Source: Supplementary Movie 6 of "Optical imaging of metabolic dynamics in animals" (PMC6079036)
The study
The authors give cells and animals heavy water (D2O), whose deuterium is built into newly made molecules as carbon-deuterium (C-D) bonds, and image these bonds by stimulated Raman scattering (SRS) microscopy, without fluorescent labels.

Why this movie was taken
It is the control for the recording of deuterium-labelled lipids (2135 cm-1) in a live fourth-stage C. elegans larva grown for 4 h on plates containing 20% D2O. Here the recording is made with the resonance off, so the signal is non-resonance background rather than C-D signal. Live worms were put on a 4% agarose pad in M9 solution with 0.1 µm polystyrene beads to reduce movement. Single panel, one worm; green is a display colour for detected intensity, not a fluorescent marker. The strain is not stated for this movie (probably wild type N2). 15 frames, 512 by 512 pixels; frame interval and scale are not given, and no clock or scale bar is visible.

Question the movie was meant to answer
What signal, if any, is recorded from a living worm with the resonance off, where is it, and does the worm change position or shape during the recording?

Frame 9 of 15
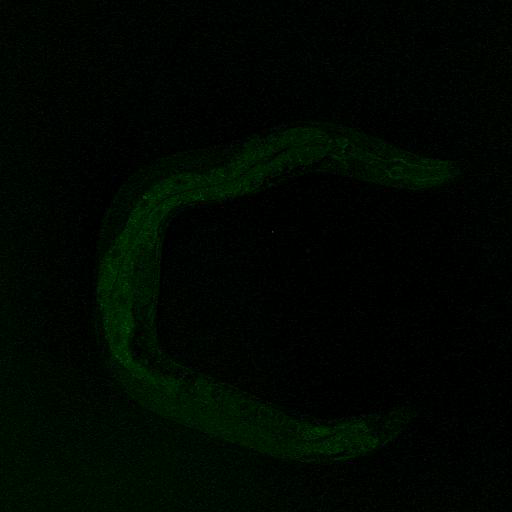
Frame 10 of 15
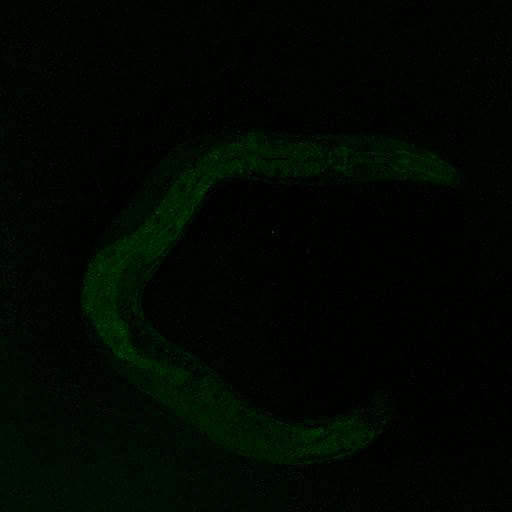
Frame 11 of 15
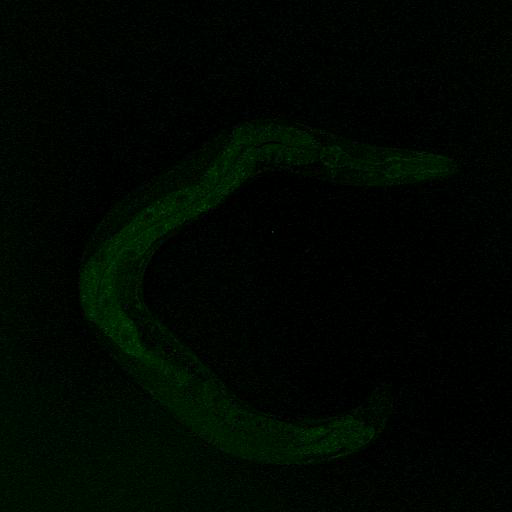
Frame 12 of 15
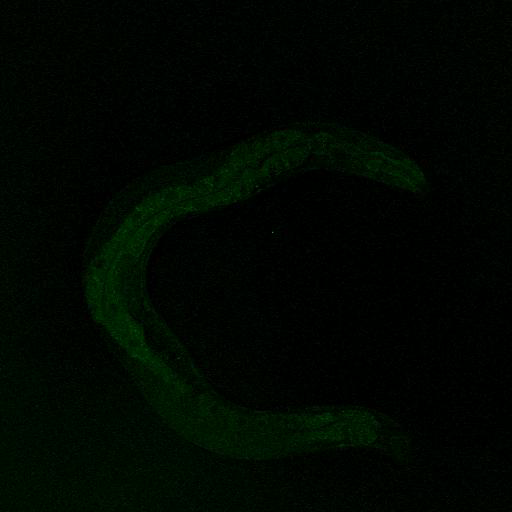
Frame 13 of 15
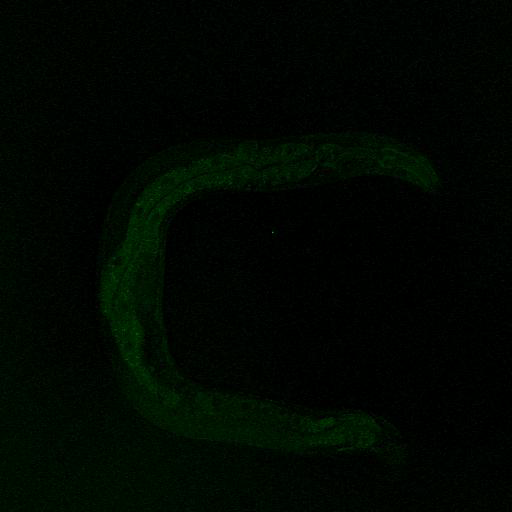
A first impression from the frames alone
The tail keeps its own slower posture while ventral bends move headward through the trunk. The tail holds a ventral hook in frames 9-11, flips within one interval, then stays dorsal in frames 12-15. Over the same frames the trunk bends advance past gut landmarks toward the head, and the trunk nearly repeats its shape about every four frames. If the reversal wave were launched by the tail, the tail should reverse with each trunk cycle, and it does not. Posterior oscillators may therefore be decoupled from the trunk, or the tail may be held by friction. That A-type motor neurons in different regions can oscillate separately is known (PMC5780044). Applying that here is inference.

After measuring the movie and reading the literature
Worm's tail holds its bend while trunk ripples
In one bead-gripped young worm, filmed twice while moving, the tail stayed hooked to one side while bends passed through the trunk and did not return to the same side when the trunk returned to the same shape; the cause was not tested, though a tail held by friction is the simplest guess.

What cannot be settled comes first. The cause of the tail's behaviour and the direction of the trunk bends are untested: there is no clock, no bead-free control and no neural signal, and all three worm recordings appear to show one animal.

The worm lies in a C, gripped by beads. After seven nearly still frames, short bends about a quarter of a body length apart ripple through its trunk. The tail hooks inward in frames 9-11 (+28 to +51 degrees), flips once, and stays outward in frames 12-15 (-35 to -43), while the trunk changes in 7 of 7 intervals.

Does the tail simply follow the trunk? Frames 8-15 cover only about two trunk cycles, and each hold lasts 0.5-0.7 cycle, which alone would suit a tail alternating once per cycle. The better test is whether matching trunks carry matching tails. In the main movie 4 of 4 matched pairs differ: 2 have opposite hooks, 2 pair a straight tail with a bent one. In Movie 4, 2 of 5 are opposite and 3 of 5 alike. The opposite pairs depend on one flip per movie. Movie 4 adds the longer hold, 8 frames and about 1.6 cycles. This argues against strict one-to-one locking, not against every form of coupling.

Several results cut the other way. The region just ahead of the tail (80-86%) and the head are no better predicted by the trunk than the tail is. With the pause included, trunk shape does predict the tail (r 0.31, p 0.021). In Movie 4 the control for this test fails. In quiet Movie 5 there is no deep hook, and tail values fluctuate, partly because the traced line follows a folded spike.

Headward movement fits better in 13 of 17 intervals, but a larger tailward step is a close alias. The first reader's tail postures are right; its headward wave is likely but unproven, and decoupled oscillators cannot be judged.

My best guess, about 50%, is mechanical: beads grip by friction, and the spike is folded back like a dragged tip. Neural decoupling is about 25% and undersampling 15%; frames seem 2.5-3 s apart.

The nearest paper, PMC5780044, shows independent head and tail waves after neuron ablation. Fig. 1e prints the changing tail only as proof of life. What remains new is a small description from one worm. Fast video of several worms, with and without beads, would decide.

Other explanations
1. Neural decoupling of posterior motor neurons, about 25%. For: independent head and tail waves after mid-body A-neuron ablation (PMC5780044); two-frequency undulation in unablated worms across a viscosity boundary (PMC5780042). Against: no neural signal; one large flip per movie is not an oscillation.
2. Undersampling of a tail that does cycle, about 15%. Eye-matching Fig. 1e times (0, 15, 25 s) to Movie 4 frames 1, 6 and about 9-11 gives roughly 2.5-3 s per frame, slow for a worm, so flips may be missed. For: main holds last only 0.5-0.7 trunk cycle; raster scanning samples tail and trunk at different instants. Against: twin trunks with unlike tails in 6 of 9 pairs argue against strict one-to-one locking, but not against locking at a sub-multiple or a changing phase.
3. Active tail posture command or other cause, about 10%; no direct evidence.
4. Image or midline artefact: rejected for the hooks, visible by eye in raw frames and bright Movie 4; not rejected for Movie 5 tail values.

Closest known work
Nearest: PMC5780044 (opened): A-type motor neurons are local oscillators for backward movement; after mid-body A-neuron ablation, head and tail show independent reversal waves, the tail-led bending being slow. Same: front and rear out of step. Differs: ablated worms with full curvature maps; here no ablation is described, only the tail region, no neural data.
PMC5780042 (opened): two-frequency undulation in forward movement, also in unablated worms in an uneven mechanical setting. Differs: there the tail is faster and rhythmic.
PMC3536676 (opened): beads immobilise by friction; passages read report head movement and undulation rate, not tail hooks.
PMC4099128 (opened): posture and flips in L4 lethargus; different behaviour.
PMC2715377 (search result only, not opened): male tail posture in mating.
Left as new: only the description of a held, rarely flipping tail hook during trunk ripples in one bead-restrained larva.

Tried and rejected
Segmentation artefact: overlays follow the body, but in Movie 5 the midline curls along the folded tail spike. Repeated or spliced frames: no two curvature profiles identical; mean brightness falls smoothly 7.2 to 6.7. Wave direction: left open by the periodic alias. Mantel test in Movie 4: its control failed, so not used. Claim that the hind body just ahead of the tail follows the trunk: withdrawn for 80-86%, kept for 75-82% in the main movie only. Gut edges as proof of backward pushing: unreliable in the main movie. Frame interval: only an approximate eye match.

